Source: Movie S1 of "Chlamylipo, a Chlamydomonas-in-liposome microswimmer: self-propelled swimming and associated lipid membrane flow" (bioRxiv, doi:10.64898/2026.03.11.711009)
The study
The authors enclose single cells of the green alga Chlamydomonas reinhardtii in giant lipid vesicles (liposomes), which they call "chlamylipos", using a water-in-oil emulsion and centrifugation. They study the behaviour of the vesicles, their membrane and the fluid inside and outside.

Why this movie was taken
It is a comparison for liposomes made with wild-type cells. The enclosed cell is from pf18, a paralysed-flagella mutant strain, and the liposome was made in a similar way to the wild-type ones. The single greyscale panel looks like phase contrast, though the caption does not name the imaging mode; no fluorescent marker is mentioned for it. In phase contrast, the paper describes the chloroplast of the cell body as visible inside a grey liposome. The paper does not identify the other objects in the field. The movie has 300 frames and plays at real-time speed; the frame interval is not stated for this movie and no clock is printed. Scale bar 10 µm.

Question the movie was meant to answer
What do the liposome and the enclosed cell do over time when the cell is a pf18 mutant?

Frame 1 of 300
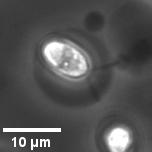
A single Chlamydomonas cell sits inside a roughly 14 µm liposome, so any force from its flagella must act on the enclosed fluid and a thin lipid membrane. In wild-type cells, two anterior flagella beat at about 50–60 Hz as dynein motors slide the axoneme's microtubule doublets, with the central pair and radial spokes helping to coordinate which dyneins are active. The pf18 mutant is known to lack the central pair, so its flagella assemble but are paralysed, at most twitching. The movie therefore asks what cell and vesicle do without flagellar propulsion; any remaining motion would probably be Brownian, or drift or flow.

The cell looks structurally intact: a smooth oval about 8–9 µm long, lying off-centre near one side of the vesicle. The chloroplast probably accounts for the bright rounded end, its cup base, and the bright margins running forward around a greyer interior, while the small bright granule cannot be identified. Two faint, dark strands leave the opposite end, as expected for flagella. One reaches toward the liposome edge; the other appears to cross its outline, perhaps in a membrane tube pushed outward or simply overlapping it in projection. The vesicle outline looks broadly round. One frame cannot establish paralysis.

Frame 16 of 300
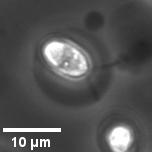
The pf18 flagella are generating no visible beat, so the enclosed cell is neither swimming nor turning by more than about a degree. Both strands keep nearly the same course from the cell's anterior end: one still points to the lower vesicle edge, and the other still crosses the outline. Flagella sweeping through wild-type strokes would change pose between frames or blur into a fan. These persistent strands therefore support paralysis, although twitches of less than about 0.1 µm, or shorter than a frame, cannot be excluded.

With no visible stroke to push on the fluid or membrane, the cell holds its off-centre position and tilt, and the vesicle keeps its rounded outline. The unidentified bright body nearby shifts by only about 0.3 µm, probably through Brownian motion or weak flow. The liposome does not share this shift, so resting on or adhering to a surface may also help hold it still. The outward strand's steady course does not settle whether it lies in a membrane tube.

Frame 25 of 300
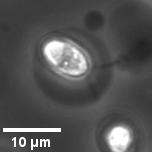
The enclosed pf18 cell is still not propelling itself, and it is not rolling about its long axis either. The small granule and the brighter chloroplast patches keep their places within the cell outline, whereas a roll would carry them across it or out of focus. Free-swimming wild-type Chlamydomonas normally rotate as they swim, so the fixed internal pattern adds to the evidence that the flagella deliver no sustained thrust or torque.

The outward strand can now be followed closer to the cell's anterior end, which makes it more likely to be a flagellum continuing past the vesicle outline than an unrelated object lying there by chance. The other strand looks fainter. As neither changes course appreciably, slight changes in height or focus explain this better than a stroke. The cell shifts by only about 0.2 µm and the vesicle stays rounded, consistent with passive jitter or weak drift.

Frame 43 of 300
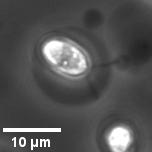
The pf18 flagella still produce no visible stroke, and cell and vesicle show only passive creep. The cell shifts by about 0.15 µm and turns by only about 1°, keeping its internal pattern and place in the liposome, whose rounded outline edges the same way. The bright neighbouring body barely moves, so movement of the whole field is unlikely. Weak flow or Brownian motion probably explains the creep, which argues against the liposome being rigidly stuck down. The dark body nearby moves about 0.4 µm, as expected if it is freer.

The lower strand, faint before, is clearer again and can be traced back toward the cell's anterior end, where the outward strand also points. The outward strand moves by about 0.2 µm, roughly as the cell's shift and slight turn would carry it. Two strands converging on the anterior end, one of them visibly carried with the cell, strengthen their identity as the flagellar pair. Since the lower one sharpens without sweeping to a new angle, a small change in focus or height is likelier than a beat. Neither strand visibly deforms the vesicle.

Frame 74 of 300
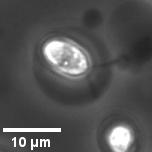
The pf18 flagella still show no sustained beat, but the passive cell rocks slightly. Its long axis turns by about 1.5° one way and then by about 2° back, while the granule and chloroplast pattern stay fixed within it, so this is a small turn of the whole cell and not a roll. The net shift of cell and bright neighbour is only about 0.15 µm each. Weak flow or rotational Brownian motion could account for rocking this slow and small; thrust would be expected to turn the cell further and repeatedly.

Both strands stay nearly straight, as expected for flagella stiffened by their outer doublets: pf18 lacks the central pair, but from other work axonemes are too rigid for thermal forces to bend them much. The outward strand follows the cell's turn closely. The lower strand keeps its course for most of the interval, then looks broader and fainter near the vesicle edge and lags the turn by about 0.1–0.2 µm. With no return sweep, a change in height or a slight pivot at its base is likelier than a stroke, though a small twitch remains possible.

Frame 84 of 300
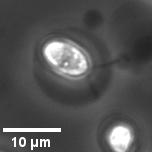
The flagella remain inactive over these few frames, and closer sampling strengthens the case for paralysis. A flagellum beating at wild-type rates would be caught at different stroke phases, yet both strands keep almost the same pose in every sample. The lower strand looks narrower again and lies close to its earlier course, so its broadening in the last note was more likely a passing change in height or focus than a lasting swing.

At this scale viscosity dominates and a pushed cell stops almost as soon as the force ends. The cell's shift of only about 0.1–0.2 µm, with its tilt and internal pattern kept, therefore shows no sustained propulsion; Brownian motion or weak flow suffices. The vesicle stays rounded.

The outward strand is sharper up to a small dark spot beyond the vesicle outline. This could be the flagellar tip, a membrane-tube end or a neighbouring object, so whether membrane encloses the strand remains unresolved.

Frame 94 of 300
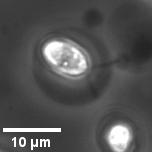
The pf18 cell still shows no swimming or sustained beating. The lower flagellum goes from faint to a thin, straight line reaching back toward the cell and then blurs again, but its angle hardly changes. This alternation fits small height or focus changes better than bending, and it supports reading the earlier broadening the same way.

The flagella probably still contain dyneins capable of producing force: in other work, pf18 axonemes can slide or even beat under altered nucleotide conditions. What is missing is probably the central-pair signal, passed through the radial spokes, that releases dynein from inhibition and coordinates it. This movie cannot test that mechanism.

The cell and liposome creep by only about 0.1 µm, with the cell's tilt and internal pattern kept, while the bright neighbour moves about 0.2–0.3 µm in roughly the same direction. Weak flow, perhaps with Brownian motion, explains this without thrust. The outward strand keeps its course, and the rounded vesicle shows no new deformation.

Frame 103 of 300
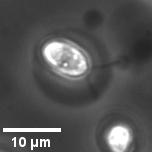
The pf18 cell remains a passive passenger, with no sign of a flagellar stroke. The cell, the liposome edge and the bright neighbour all creep by just over 0.1 µm in nearly the same direction. A flagellar push would act first on the cell and the fluid around it, and would not carry a separate neighbour along equally. Weak flow or drift of the whole field is therefore the simplest explanation, and this interval gives no sign of the cell moving within its vesicle.

The lower flagellum becomes traceable back toward the cell's anterior end again, at nearly the same angle, so a small height or focus change still fits better than a beat. The outward strand also holds its course; its slight bow near the vesicle edge is too small to call active bending. The cell's tilt and the granule's place are unchanged, and the vesicle stays rounded, with no new bulge where either strand meets its outline.

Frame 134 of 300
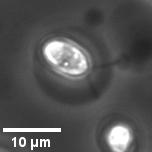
The pf18 cell stays passive over this longer stretch, with both flagella holding nearly the same angles throughout. The outward strand keeps its course across the vesicle outline, and the lower one only becomes slightly clearer. No bend travels along either, so the outer doublets still appear not to be producing coordinated sliding.

The cell and its granule creep by about 0.1 µm early on, pause, then move back by about 0.15 µm late in the interval, with the tilt kept to within about 1°. A push with a set direction would not reverse like this. The vesicle edge ends about 0.2 µm from where it began, in the same direction as the cell's return, and the dark body nearby moves by a similar amount, while the bright neighbour scarcely ends up displaced. Drift of the whole field therefore explains this creep less well than it did last time; local flow or Brownian motion is likelier. A weak twitch cannot be excluded, but no change in flagellar pose accompanies the shift. The vesicle stays rounded, so nothing visible is pushing its membrane outward anew.

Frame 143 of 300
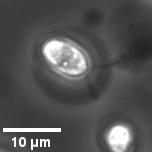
The pf18 cell now turns slightly as a whole: its anterior end swings by about 2° toward the lower flagellum's side, and both flagella swing with it. The lower one's far end moves about 0.2 µm, the outward one's about 0.1 µm, close to what carriage by a turning cell predicts, so neither bends nor strokes. That the outward strand moves with the cell body also supports its being attached there and not merely overlapping.

The cell also creeps by about 0.15 µm, and the liposome edge and the small dark body nearby move similarly, whereas the bright neighbour hardly moves, so local flow or Brownian motion fits better than drift of the whole field. Whether the liposome turns too cannot be seen, because its round outline carries no marks.

A thin outline, probably the vesicle edge, is a little clearer beside the cell's posterior end, suggesting that only a narrow fluid layer separates them there. Viscous drag in such a layer would slow turning of the cell relative to the membrane, although adhesion could look the same. The vesicle stays rounded, and the clearer outline probably reflects a small height change, not membrane remodelling.

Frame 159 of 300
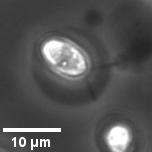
The pf18 cell still generates no visible stroke, but its slow turn continues and then stalls. The anterior end swings about another 1.5° toward the lower flagellum's side in the first half of the interval, then holds and begins to ease back. The granule and chloroplast pattern turn with the outline, so the whole cell rocks in the plane of view without rolling. Its position hardly changes until late, when it creeps by about 0.1 µm toward its posterior side; the bright neighbour shifts similarly, so weak flow or slight drift may account for part of this.

The lower flagellum becomes a sharper, thinner line, and its far end moves by about 0.2 µm, as expected for a stiff rod anchored at the basal bodies of a turning cell. The outer part of the outward strand looks flatter at times because it is carried the same way. Neither strand swings more than the cell does, so passive rocking explains this without a stroke. The rocking is slow and only a few degrees, the kind of motion rotational Brownian motion or weak flow could produce. The vesicle stays rounded, with no visible sign of a new load on its membrane.

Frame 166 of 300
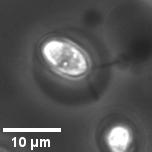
The pf18 cell rocks back: its long axis turns by about 1.5°, returning its anterior end toward where it was, and the cell drifts by about 0.1 µm toward its anterior side, undoing its last creep. Such back-and-forth movement fits Brownian jitter or weak fluctuating flow better than propulsion with a set direction. The liposome edge and the bright neighbour shift roughly the same way, which points to flow or field drift for the translation, but not for the turn. The granule and chloroplast pattern keep their places in the cell, so it is not rolling.

The flagella swing because the cell does. The far end of the lower one moves by about 0.3 µm, near the 0.25 µm expected if it is simply carried by the cell's shift and turn, and the outward strand steepens in step with it. Two flagella and the cell body moving together as one rigid piece argue against a twitch or a stroke of either flagellum, and no bend travels along them. The vesicle stays rounded.

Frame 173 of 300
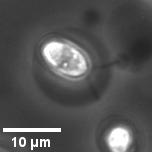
The pf18 cell makes no stroke in this short interval and goes on rocking slowly back, by about another 1°, its granule and internal pattern turning with it. A turn that carries on smoothly in one direction, at a small fraction of a degree per frame, is unlike the alternation of power and recovery strokes.

The cell, lower vesicle edge and bright neighbour creep together by about 0.1–0.15 µm, so slight field drift or weak flow is more likely than thrust. The small dark body does not follow, which favours local flow or independent Brownian motion for at least some objects. The outward strand's outer part hardly moves although the cell does; that is what its turn predicts, because the shift and the swing nearly cancel there. The lower flagellum's far end moves by less than 0.1 µm, again about as much as the cell would carry it. The vesicle stays rounded.

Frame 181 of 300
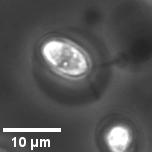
The pf18 cell is still carried passively, with no stroke from either flagellum. Cell, lower vesicle edge and bright neighbour all creep the same way by about 0.1–0.2 µm, and the small dark body largely follows this time. Motion shared by separate objects points to slight field drift or broad flow rather than thrust, which would act mainly on the cell and the fluid around it. The cell also turns back by nearly another 1° with its internal pattern kept, so the few degrees of rocking that began around frame 140 have now been undone.

Both flagella fade somewhat and move with the cell: their far parts shift by about 0.15 µm, close to what the cell's creep and turn predict. A small height or focus change explains the fading. A rocking excursion of the whole cell that lasts about 40 frames and carries both flagella rigidly is far slower and smoother than a beat would be, and passive rotation is enough to explain it. The vesicle stays rounded, with no new membrane deformation.

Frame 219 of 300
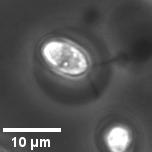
The pf18 cell remains a passive passenger over this longer stretch, but it turns slowly by about 2°, its anterior end now swinging away from the lower flagellum's side. Its centre ends within about 0.1 µm of where it began, the granule keeps its place in the cell, and the bright neighbour barely moves, so drift of the field cannot produce this turn. Rotational Brownian motion or weak local flow could. The small dark body nearby shifts by about 0.15–0.2 µm.

Both flagella become clearer and swing with the cell. The outward one's far part moves by about 0.3 µm, almost exactly as a rigid extension of the turning cell would, and the dark spot beyond it shifts the same way by about 0.2 µm. It is now a thin, nearly straight line from near the cell's anterior end, across the vesicle outline, to that spot. Continuity and shared movement together strengthen its identity as a flagellum, although membrane around it still cannot be seen. The lower one's sharper, thinner look probably reflects a height or focus change. The vesicle keeps its rounded shape as the strands swing, and no stroke accompanies the turn.

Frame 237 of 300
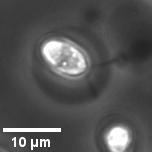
The pf18 cell is still carried passively, creeping about 0.15 µm toward its posterior side, mostly late in the interval, and turning back by about 1.5–2°. The liposome edge moves the same way by a similar amount, while the bright neighbour barely moves, so local flow or Brownian motion of the whole liposome fits better than field drift. The granule and chloroplast patches keep their arrangement within the cell, so it rocks in the plane of view and does not roll. Reversing the previous turn again points to passive rocking without a set direction.

Neither flagellum makes a stroke that could drive this. The lower one's far end swings by about 0.25 µm, close to what the turning cell predicts, while it alternates between a thin line and a broader, fainter one. The outward one is traceable closer to the cell's anterior end but swings less than expected, by under 0.1 µm, and the dark spot at its outer end also moves little. Outside the vesicle the strand may therefore be held back, perhaps by contact with that spot or by the membrane it crosses, although the difference is near the resolution limit. The vesicle stays rounded.

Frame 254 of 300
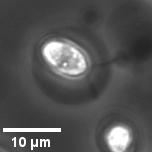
The pf18 cell is still carried passively, and its last creep partly reverses. After holding almost still for about the first half of the interval, cell and granule move back by about 0.15 µm, roughly toward the anterior end, with chloroplast pattern kept and the tilt varying by no more than about 1°. The bright neighbour shifts by a similar small amount, while the dark body near the liposome moves about 0.2 µm in a different direction. Thrust would not produce that mixture; weak flow or slight drift, with Brownian motion of the freer body, probably does.

The lower flagellum holds its course, then becomes broader and fainter at the end, about when the cell shifts. A small height change or passive wobble could explain both; a weak twitch cannot be excluded, but no sweep or travelling bend accompanies the shift. The outward flagellum keeps its line across the vesicle outline, and the vesicle stays rounded, with no visible sign of a new push on its membrane.

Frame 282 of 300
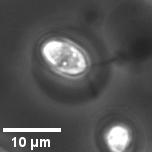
The pf18 cell remains a passive passenger, creeping only about 0.1–0.15 µm while its tilt, granule and chloroplast pattern stay fixed relative to one another. The bright neighbour and the small dark body nearby each shift by roughly 0.2 µm, but not in the same direction, so weak flow or slight drift combined with Brownian motion fits better than thrust from the cell.

The lower flagellum, broad and faint in the last note, soon narrows to a thin line at nearly the same angle, then broadens slightly again without any movement of the cell to match. That weakens the suggestion that its broadening and the cell's last shift shared a cause, and favours small changes in height or focus over a twitch. The outward flagellum is again traceable almost to the cell's anterior end and keeps its nearly straight line. The vesicle stays rounded, as expected when nothing inside is visibly pushing on its membrane.

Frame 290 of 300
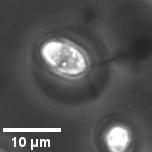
The pf18 cell is still carried passively, and little changes in this short interval. It creeps by about 0.1 µm, close to the resolution limit, and its granule and chloroplast pattern keep their arrangement, so it shows no clear roll or turn. The bright neighbour shifts by a similar or slightly larger amount, while the small dark body above the liposome moves about 0.3 µm in a partly different direction. Brownian motion with weak flow or slight drift explains this mixture without thrust.

Both flagella keep their courses. The outward one holds its line across the vesicle outline, and the lower one changes only slightly in clarity near the vesicle edge, with no bend travelling along it. Late in the movie, no sampled interval has shown a repeated stroke, which supports sustained paralysis, though isolated weak twitches remain possible. The vesicle stays rounded, consistent with its membrane receiving no visible active push from within.

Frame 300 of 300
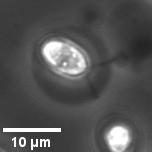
The pf18 cell ends the movie as it began, a passive passenger in a rounded liposome with no visible flagellar beat. The cell creeps by only about 0.1 µm and turns by about 1°, with its chloroplast pattern kept, and the bright neighbour shifts similarly, so slight drift or weak flow is enough to explain it. The lower flagellum narrows from a broad, faint streak to a thin line at nearly the same angle, and the outward one keeps its course across the vesicle outline, which again fits a height or focus change better than a stroke.

Across the movie, flagella that are present but not beating accompany a cell that does not swim and only rocks slowly through about 5–6° in all, carrying both flagella largely as a rigid body, while the vesicle neither visibly deforms nor travels. That is consistent with vesicle motion needing active beating, but it takes the wild-type comparison to show it. Twitches too small or brief to see, the missing central pair and any membrane around the outward flagellum remain beyond what these frames can settle.

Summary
A Chlamydomonas cell normally swims because dyneins bend its two flagella in coordinated waves. Inside a liposome, that beating would act on the enclosed fluid and membrane. pf18 is known to lack the central pair, which helps coordinate the dyneins, so its flagella assemble but are paralysed (PMC7005269).

At frame 1 the cell lies off-centre in a roughly 14 µm liposome, with two strands, very probably its flagella, at the anterior end. One reaches the vesicle edge and the other crosses its outline. No frame shows a stroke or a travelling bend. The cell does rock slowly: it turns about 3° between frames 134 and 151, turns back by frame 181, and continues to the opposite extreme near frame 220, about 5–6° in all. Both flagella are carried with it largely as a rigid body, so their small swings are mostly the cell's, not strokes.

The cell and vesicle creep back and forth by tenths of a micrometre, the cell ending about 0.3 µm from its start, with its chloroplast pattern kept. The vesicle stays rounded. Weak flow, field drift or Brownian motion can explain this without thrust.

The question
The movie answers clearly at the level of overall behaviour: the pf18 cell does not swim or spin, and its liposome neither travels persistently nor visibly deforms. By contrast, the study's movie of a liposome holding two Chlamydomonas cells (Movie S2) shows angular, changing vesicle outlines and cells that change places within a few frames, and a wild-type chlamylipo (Movie S3) travels tens of micrometres.

It answers only partly why. The contrast is consistent with liposome motion needing active beating, but one pf18 cell cannot show how typical this is, and twitches smaller than about 0.1 µm or shorter than a frame would be missed. The movie does not test the central-pair mechanism or show subtle fluid flow.

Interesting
First, a flagellum crosses the vesicle outline without beating, best seen at frames 84, 219 and 300. It swings with the cell body, which favours real attachment over chance overlap. In the study's labelled-lipid movie of a beating cell (Movie S5), membrane protrusions come and go; here a stiff, unbeating axoneme could hold one open, though projection or a ruptured membrane is possible. Confidence is fairly high for the flagellum, low for the tube. A fluorescent lipid and confocal sections would test this.

Second, the rocking is slow and small. Thermal rotation could probably turn an object of this size by a few degrees in seconds, so no motor is needed. The outer strand lags the cell by 0.1–0.2 µm after about frame 240, perhaps because its outside part is held by membrane or a neighbouring object. Confidence is moderate for passive rocking, low for the tether. A known frame interval, larger vesicles and deflagellated cells would separate free rotation, confinement and adhesion.

Third, the dark body near the liposome moves about 1.2 µm between frames 1 and 300 and grows fainter, while the cell ends only about 0.3 µm away. It is probably freer and changing height, suggesting that drag or adhesion restrains the chlamylipo. Confidence is moderate for the difference, low for the cause. Tracer beads and cell-free liposomes would test it.

